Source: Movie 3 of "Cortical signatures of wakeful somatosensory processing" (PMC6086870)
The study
The authors image voltage across both cortical hemispheres of head-fixed mice through a thinned-skull window, and compare responses to whisker air puffs in lightly sedated (wakening) and awake animals.

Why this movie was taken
It is the pixel-by-pixel map for the awake condition, a grand average of 16 datasets from 5 habituated mice. CaMK2A-tTA;tetO-chiVSFP mice express the voltage indicator chiVSFP Butterfly in excitatory pyramidal neurons. Colour shows the change in acceptor/donor fluorescence ratio (ΔR/R, -0.15% to 0.15%): red is depolarisation, blue hyperpolarisation, white near baseline. Maps were aligned to the Allen Mouse Brain Atlas and right-puff trials mirrored, so all count as left puffs; the inset marks the whiskers at upper left, making the right hemisphere contralateral. Dorsal view, front at top as in the inset. The top-right square is probably a stimulus marker, but this is not stated. Puff 20 ms; 150 frames per second; clock from -61.54 to 664.4 ms. No scale bar; original imaged field about 10 × 10 mm.

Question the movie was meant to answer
Where and when does pyramidal-cell voltage change across the two hemispheres after a whisker puff in awake mice?

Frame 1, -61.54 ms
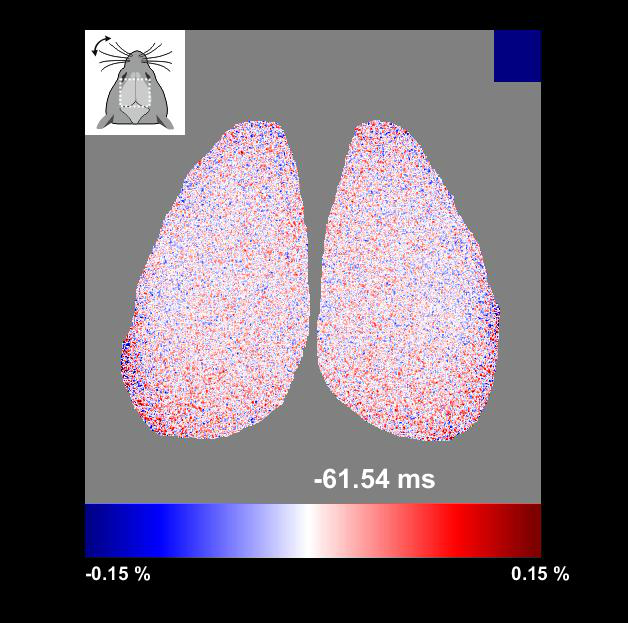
The pyramidal neurons of the dorsal cortex are at their pre-stimulus baseline, about 60 ms before the puff. Both hemispheres are seen from above, from frontal and motor areas at the front, through somatosensory cortex including the barrel field at mid-lateral level, to visual areas at the back. chiVSFP sits in the pyramidal-cell membrane, and its ratio reports voltage averaged over many cells, mostly subthreshold synaptic potentials in superficial dendrites rather than single spikes.

From other work, deflected whiskers excite trigeminal afferents, which relay through the brainstem and crossed thalamus (VPM, POm) to the opposite barrel cortex. From there, excitation can reach whisker motor cortex through corticocortical axons and the other hemisphere through the callosum. The puff to the left whiskers therefore tests when the right barrel field depolarises, how far activity spreads, and whether inhibition or hyperpolarisation follows.

For now, neither barrel field nor motor cortex stands out: small positive and negative values are intermingled across both hemispheres, with slightly stronger positive values posteriorly. Awake cortex is not silent, but ongoing activity unrelated to the puff largely cancels in a 16-dataset average. The stronger speckle at the lateral and posterior rims is probably measurement noise where signal is weak, not local activity.

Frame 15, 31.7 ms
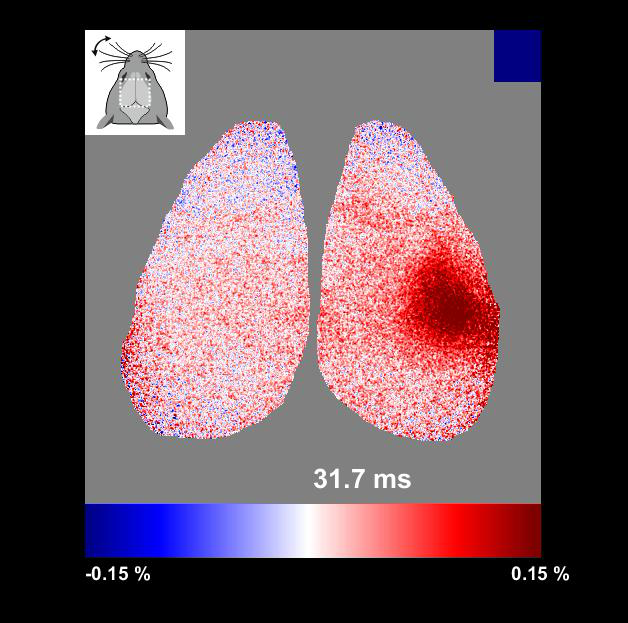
The right barrel cortex has received the whisker volley. Its pyramidal neurons were still at baseline at about 18 ms; by 25 ms a small, weak focus (about 0.045%) appears in the right barrel field and reaches the secondary somatosensory cortex (S2) beside it, and by 31.7 ms the core is at the scale limit. This contralateral focus fits the crossed VPM/POm input, probably amplified by recurrent excitation into superficial dendrites. S2 rises with the barrel field within one frame, which fits other work in which whisker responses reach S2 only about 3 ms after S1 (PMC6972923). Air travel, relay synapses and indicator kinetics probably all add to the delay.

By 31.7 ms depolarisation already reaches well beyond the focus. It grades across most of the right hemisphere, with a weaker anteromedial patch where whisker motor cortex lies, consistent with fast S1-to-M1 axons. The left hemisphere is weakly depolarised without a clear barrel focus, perhaps through callosal input or a brief arousal signal. Both frontal poles stay near or slightly below baseline.

Both posterolateral rims are now mostly positive, so they may carry more than noise. On the right S2 accounts for part of this, but auditory cortex responding to the puff's sound is possible on both sides. The earlier posterior positivity faded before the puff, so it was not evoked.

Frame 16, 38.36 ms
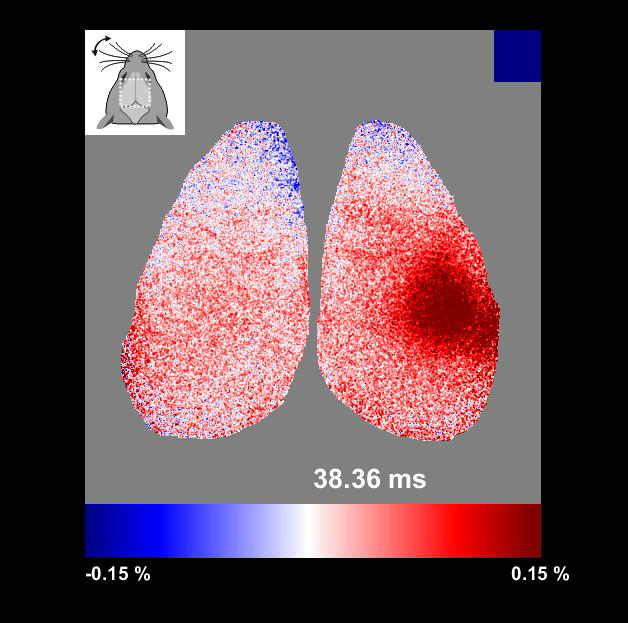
The right barrel cortex is still recruiting its neighbours: over one 6.7 ms frame, the strongly depolarised territory widens toward the midline, forward, and back toward the lateral edge. Layer 2/3 horizontal axons probably carry this subthreshold excitation beyond the barrels receiving the main thalamic input, although POm input and responses from many deflected whiskers could also broaden it. The core is at the scale limit, so its peak cannot be timed here.

Right posterior cortex, including visual areas, has moved from mixed values to clear depolarisation, and the anteromedial patch persists with stronger activity bridging it to the barrel field. The left hemisphere depolarises slightly more but still lacks a sharp barrel focus, which fits diffuse callosal or arousal-related drive better than a second direct whisker volley.

Left medial frontal cortex, by contrast, turns more negative. This could be lost excitatory drive or inhibition of pyramidal cells, but a midline vascular or movement signal is also possible.

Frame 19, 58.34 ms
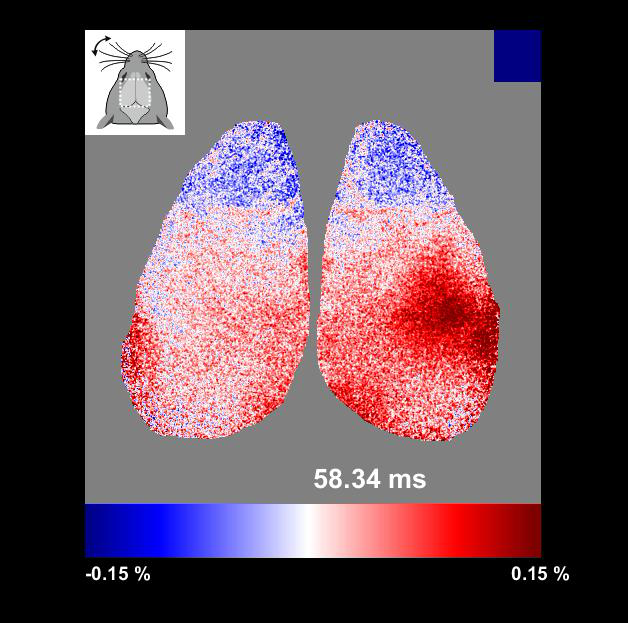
The right barrel cortex has passed its broadest excitation and is repolarising: the saturated core is still wide at 45 ms, then contracts to a small remnant. Feedforward and recurrent inhibition from local interneurons, together with fading thalamic drive, probably curb it; neither is labelled here. The anteromedial motor patch also fades, consistent with a brief S1-to-M1 volley.

Depolarisation persists at the right lateral edge, in the positions of S2 and auditory cortex, now partly separated from the barrel core. It strengthens at the left auditory position while the left S2 position beside it falls back, so the left rim is unlikely to be a whisker response. This bilateral pattern favours an auditory response to the puff. Posteromedial cortex, probably retrosplenial and medial visual areas, depolarises first on the right and then more weakly on the left, while right posterolateral visual cortex drops back, so activity is redistributing rather than simply spreading.

Frontal cortex turns negative on both sides, which weakens a purely left-sided explanation. Its abrupt rear border runs straight and level across both hemispheres and follows no cortical area, so it is probably an imaging or processing edge and should not be read as an anatomical limit of inhibition.

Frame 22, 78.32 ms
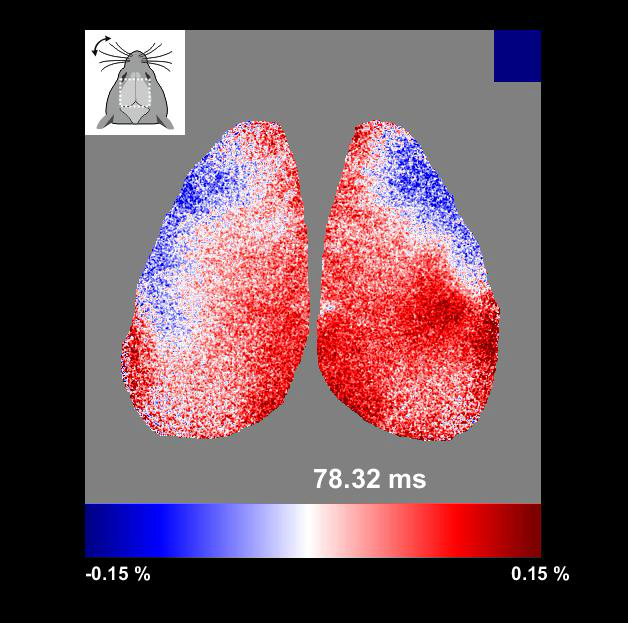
Pyramidal activity is reorganising from a one-sided whisker response into a bilateral pattern, with medial cortex depolarising and anterolateral cortex hyperpolarising. The right barrel core keeps fading but stays depolarised. Meanwhile, posteromedial depolarisation strengthens on both sides, still more on the right, and medial frontal cortex flips from negative to positive within about 20 ms. This near-symmetry suggests a shared drive to retrosplenial, cingulate and secondary motor areas, perhaps arousal or preparation to move.

The negative signal withdraws from the frontal midline and, from about 65 ms, takes over lateral sensorimotor cortex on both sides, in the positions of mouth and nose somatosensory cortex and lateral motor cortex, extending further back on the left. In trained mice, a whisker stimulus likewise suppresses orofacial sensorimotor cortex, and this helps withhold premature licking (PMC8285666); these mice had no such task to perform, so any similarity is a guess. The left cortex mirroring the right barrel field is now slightly below baseline, so callosal input is not producing net excitation there; callosally recruited inhibition or lost background drive could explain this. Movement-related signals remain possible.

The negative zone now crosses the earlier straight border, so the edge that made that border cannot account for all of it. Both posterolateral rims stay positive.

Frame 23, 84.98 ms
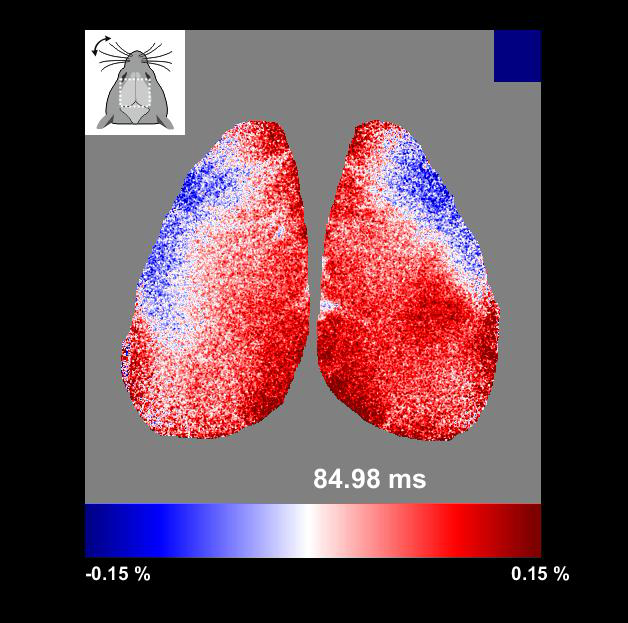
The strongest pyramidal depolarisation is moving from the right barrel field to posteromedial cortex. Over this 6.7 ms step, retrosplenial and medial visual areas deepen on both sides, nearing the scale limit on the right, while the barrel core softens into its surroundings. Because the medial signal grows as the barrel signal declines, it is unlikely to be passive spread; a later corticocortical or thalamic input, or a shared arousal drive, fits better. Medial frontal cortex strengthens in parallel on both sides, supporting a midline network that is recruited together. A stimulus-evoked blood-flow response would normally be slower than this, but movement cannot be excluded.

Right posterolateral visual cortex, which had dropped back, depolarises again, so its earlier fall was transient.

Anterolateral cortex stays negative on both sides with little change in extent. Sustained inhibition or lost excitatory drive there could explain this, but the voltage map cannot separate them. The tiny near-baseline notch beside the right midline probably reflects a vessel or uneven coverage, not local inhibition.

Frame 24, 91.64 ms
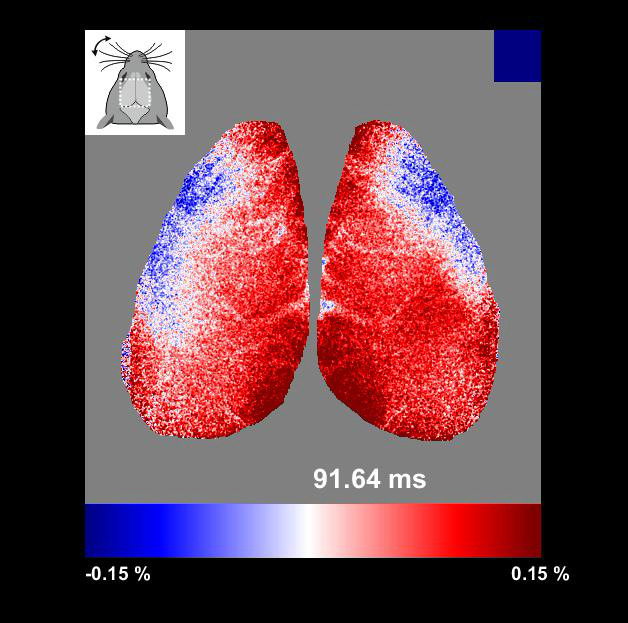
Pyramidal cells across both hemispheres are depolarising together, so the shared late response now outweighs the one-sided whisker response. Posteromedial cortex, probably retrosplenial and medial visual areas, reaches the scale limit on both sides within this 6.7 ms step, with the left nearly catching up. Medial frontal and parietal cortex also deepen, which fits a common thalamocortical or arousal-related drive recruiting the midline network, perhaps with preparation to move.

The right barrel field stays depolarised but barely stands out, mainly because its surroundings have risen. Its fading contrast therefore no longer shows that the barrel neurons themselves are still repolarising.

Anterolateral cortex remains negative but shrinks and weakens slightly on both sides, as if inhibition is easing or excitation is returning.

Pale, branching lines now cross both hemispheres near the midline notch, probably surface vessels that contribute little voltage signal. Their emergence also keeps a movement or vascular contribution to the widespread rise possible.

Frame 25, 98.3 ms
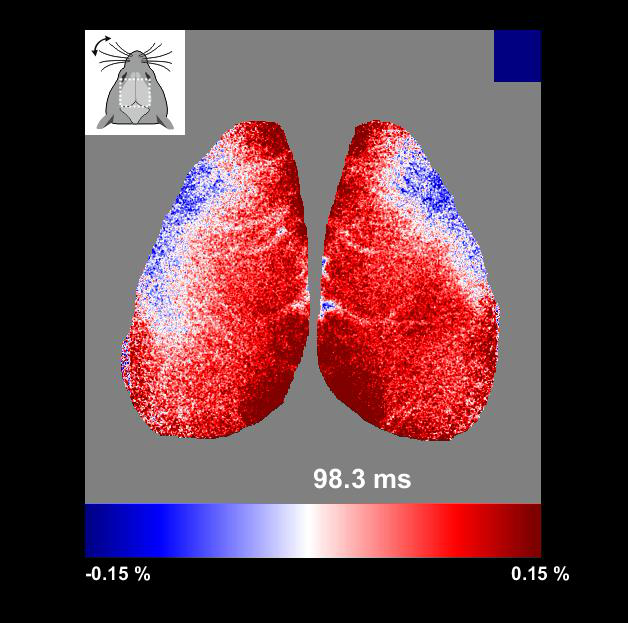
Pyramidal cells are still being recruited into the shared late depolarisation, and the left hemisphere is catching up. Left parietal, medial somatosensory and visual cortex deepen over this 6.7 ms step, while the saturated posteromedial territory expands on both sides and remains larger on the right. The right barrel field is now only a faint rise within this activity. Such near-synchronous growth fits broad thalamocortical or arousal-related drive, probably reinforced by corticocortical loops, better than a wave leaving the barrel field.

Anterolateral cortex stays negative, but its medial margin retreats slightly on both sides, as if excitation is encroaching on it.

The notch beside the right midline, near baseline before, turns clearly negative as the surrounding cortex rises. Opposite changes at a probable vessel strengthen the case for some movement or blood-related contribution. The posteromedial zone ends abruptly on its lateral side; toward the rear this edge lies inside the area the atlas places as primary visual cortex, so the zone may not map cleanly onto retrosplenial and medial visual areas.

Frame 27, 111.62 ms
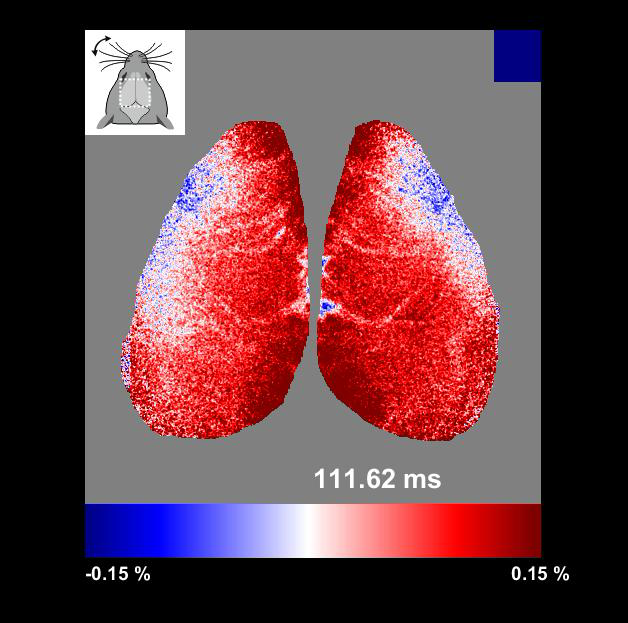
Pyramidal cells remain broadly depolarised, but areas are now peaking at different times. The posteromedial response passes its widest extent at about 105 ms: saturation in probable retrosplenial and medial visual areas then thins slightly on both sides, although signal at the scale limit hides any change in the core. Medial frontal cortex instead goes on depolarising, and its near-saturated territory grows by more than half on each side; medial somatosensory cortex also deepens. A drive that reaches posteromedial cortex first and the frontal midline slightly later would fit this, and in other work auditory stimuli activate auditory, then retrosplenial, then medial secondary motor cortex in that order (PMC13313688).

The anterolateral negative zone shrinks and weakens progressively on both sides. On the left, the lateral strip mirroring the right barrel field returns to about baseline or just above. Waning inhibition or restored excitatory input could explain this; its two-sided recovery fits a shared drive better than delayed callosal excitation from the right barrel field, which no longer stands out.

Branching vessel-like lines sharpen across both hemispheres, and the notch beside the right midline stays negative. This growing vascular pattern suggests that movement or blood-related signals increasingly contaminate the map, so the plateau may not be purely voltage.

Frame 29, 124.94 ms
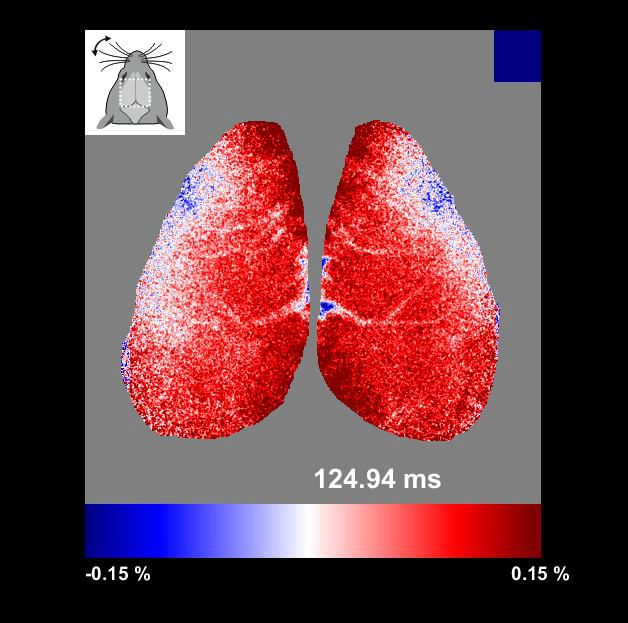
The probable retrosplenial and medial visual pyramidal cells are now repolarising from their late peak while the rest of the cortex stays depolarised. Signal at the scale limit retreats step by step, breaking up to scattered patches on the left and shrinking to a narrower midline-side zone on the right. Fading synaptic drive or recruited inhibition could each explain this. Medial frontal cortex and the medial somatosensory areas hold their level, while right parietal cortex eases slightly, so the midline network that rose together is no longer changing in step.

Anterolateral cortex keeps recovering on both sides, and the left lateral strip edges above baseline. With the posteromedial peak falling, depolarisation becomes more even across each hemisphere, with no renewed barrel focus.

The vessel-like lines sharpen and the notch beside the right midline turns more negative. Because this vascular pattern grows while the posteromedial signal falls, movement or blood probably does not account for the whole late peak, though it may still colour the remaining plateau.

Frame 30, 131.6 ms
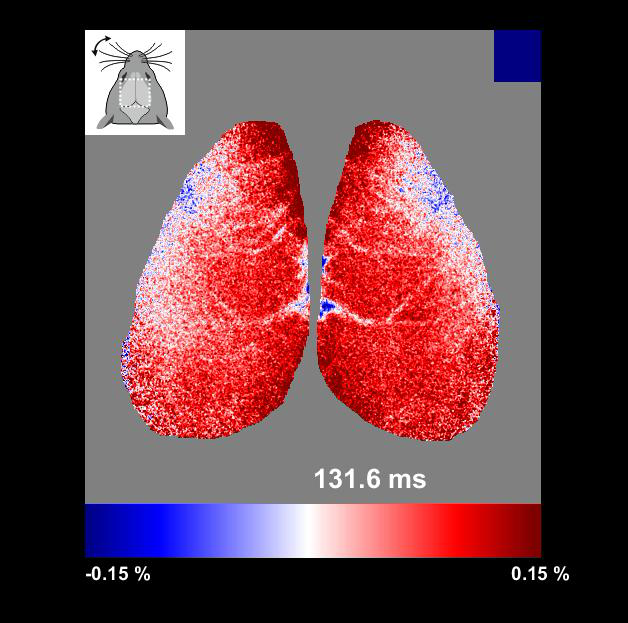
The right posteromedial pyramidal cells are losing the extra depolarisation that set them apart from the left. Over this 6.7 ms step their zone at the scale limit thins to a narrow strip along the midline edge, and the probable retrosplenial and medial visual areas become nearly even across the hemispheres. Withdrawal of a shared thalamocortical or arousal-related drive, or recruited inhibition, would both fit. The cells remain well above baseline, so this is partial repolarisation rather than hyperpolarisation.

Medial frontal cortex, probably secondary motor and cingulate areas, holds its level and is now the strongest bilateral signal. Its persistence suggests a separately sustained input, perhaps linked to preparing or making a movement, though no behaviour is shown.

Anterolateral cortex weakens slightly further in its negativity, while the left lateral strip makes no clear further gain. The vessel-like lines and midline notch barely change as the right posteromedial signal falls, so a vascular artefact alone explains this decline poorly.

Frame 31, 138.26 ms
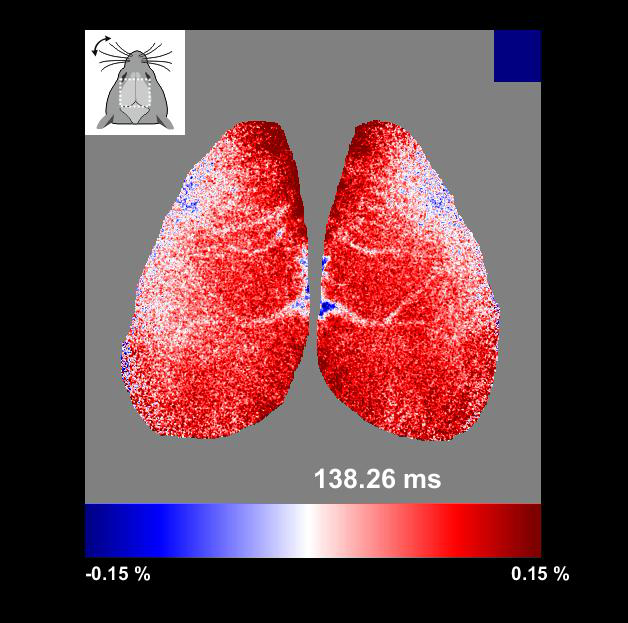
Retrosplenial pyramidal cells keep repolarising while visual and medial frontal cortex hold on. Over this 6.7 ms step the probable retrosplenial signal falls by about a tenth on both sides, no more slowly than in the step before, and the strip near the scale limit along the right midline edge thins. The tissue still stays well above baseline. Visual cortex farther back barely changes, so the posterior response is splitting: fading synaptic drive or recruited inhibition seems to act first near the midline, while visual areas keep a broad, nearly symmetric depolarisation.

Medial frontal cortex holds its strong bilateral signal, with only a slight thinning, which still favours a separately sustained input there. Anterolateral negativity weakens again on both sides, leaving scattered negative patches in mostly near-baseline cortex, as expected if inhibition wanes or excitatory drive returns.

The branching vessel-like lines sharpen slightly, especially on the right, so some of the plateau may still come from blood or movement.

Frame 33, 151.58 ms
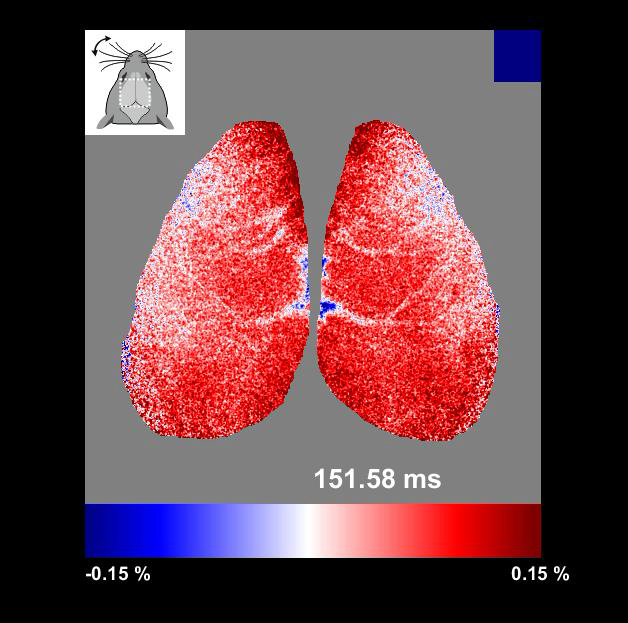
The right barrel cortex is losing much of its remaining advantage over its left counterpart, so the map now looks less like a whisker response and more like a shared cortical state. Pyramidal cells in the right barrel field repolarise slightly while the mirrored left cortex rises slightly, which roughly halves the difference between them. Fading thalamic and recurrent excitation, or lingering local inhibition, could explain the fall; because the cells stay above baseline, there is no clear post-response hyperpolarisation.

Medial frontal cortex begins to ease: its near-saturated territory shrinks by more than half on both sides and persists mainly along the midline edge. Its input is therefore not as steady as it seemed, although it still outlasts the posteromedial peak. Probable retrosplenial, parietal and medial somatosensory cortex keep repolarising too, whereas visual cortex holds its level.

Anterolateral negativity thins further on both sides, and its average reaches about baseline. The vessel-like lines and midline notch persist without a consistent overall increase, so blood or movement may still colour the plateau.

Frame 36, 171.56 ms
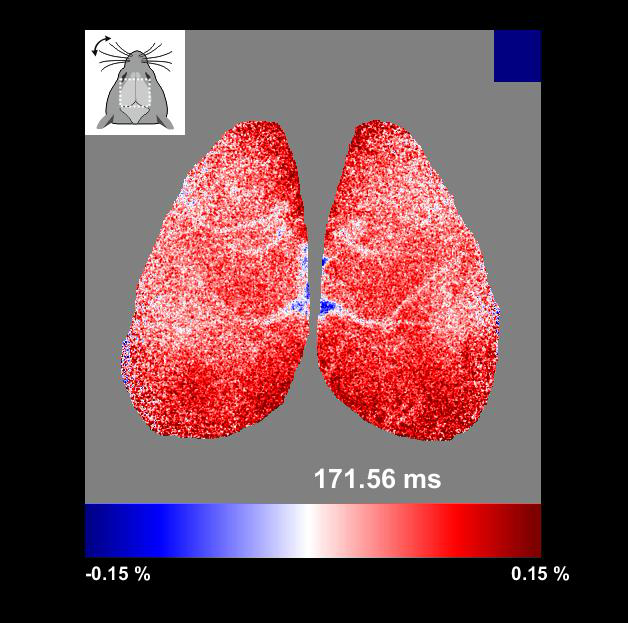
Pyramidal cells in medial frontal cortex are repolarising on both sides, while anterolateral cortex completes its return from negative to weakly positive. The near-saturated frontal territory disappears over these 20 ms, leaving the strongest frontal signal at the midline edge and frontal poles, and the anterolateral negative patches thin to a few specks. Opposite changes in neighbouring areas even out the front of the cortex. They argue against one global drive simply fading; waning frontal excitation together with released inhibition, or returning input, anterolaterally would fit.

Parietal, medial somatosensory and retrosplenial cortex ease as well, but visual areas, including medial ones, hold their level and are now the most strongly depolarised. This corrects my suggestion that frontal cortex had the more sustained input: the visual plateau is outlasting it, perhaps through thalamocortical or arousal-related drive.

The right barrel field stays weakly depolarised, with no second whisker response or net hyperpolarisation. The vessel-like lines and midline notch persist, so some blood or movement contribution remains possible.

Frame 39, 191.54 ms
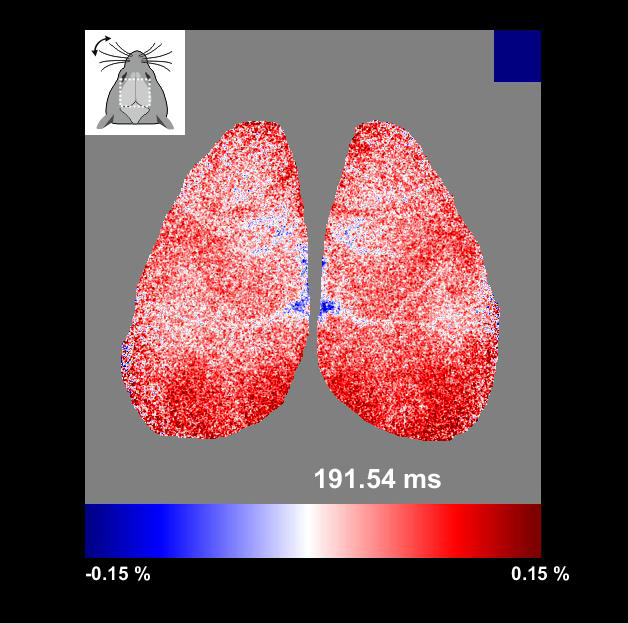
Pyramidal cells are leaving the shared late depolarisation, medial cortex first. Over these 20 ms, medial frontal and parietal cortex repolarise on both sides, and a patch of probable secondary motor cortex reaches about baseline. Waning thalamocortical or arousal-related drive, or recruited inhibition, could explain this.

Anterolateral sensorimotor cortex instead edges further above baseline and now exceeds the medial motor areas beside it, reversing the pattern seen near 80 ms. This opposite course argues against uniform decay of one signal; excitation may be reaching lateral areas later, perhaps with whisker or face movement, although no behaviour is shown.

Posterior cortex also begins to ease, mainly in its anterior and medial parts, so its plateau is not as steady as I suggested. Visual areas farther back remain the most depolarised, and the right barrel field stays weakly positive.

The frontal vessel-like lines turn slightly negative as the surrounding signal falls, so a small blood or movement contribution may lower the apparent voltage there.

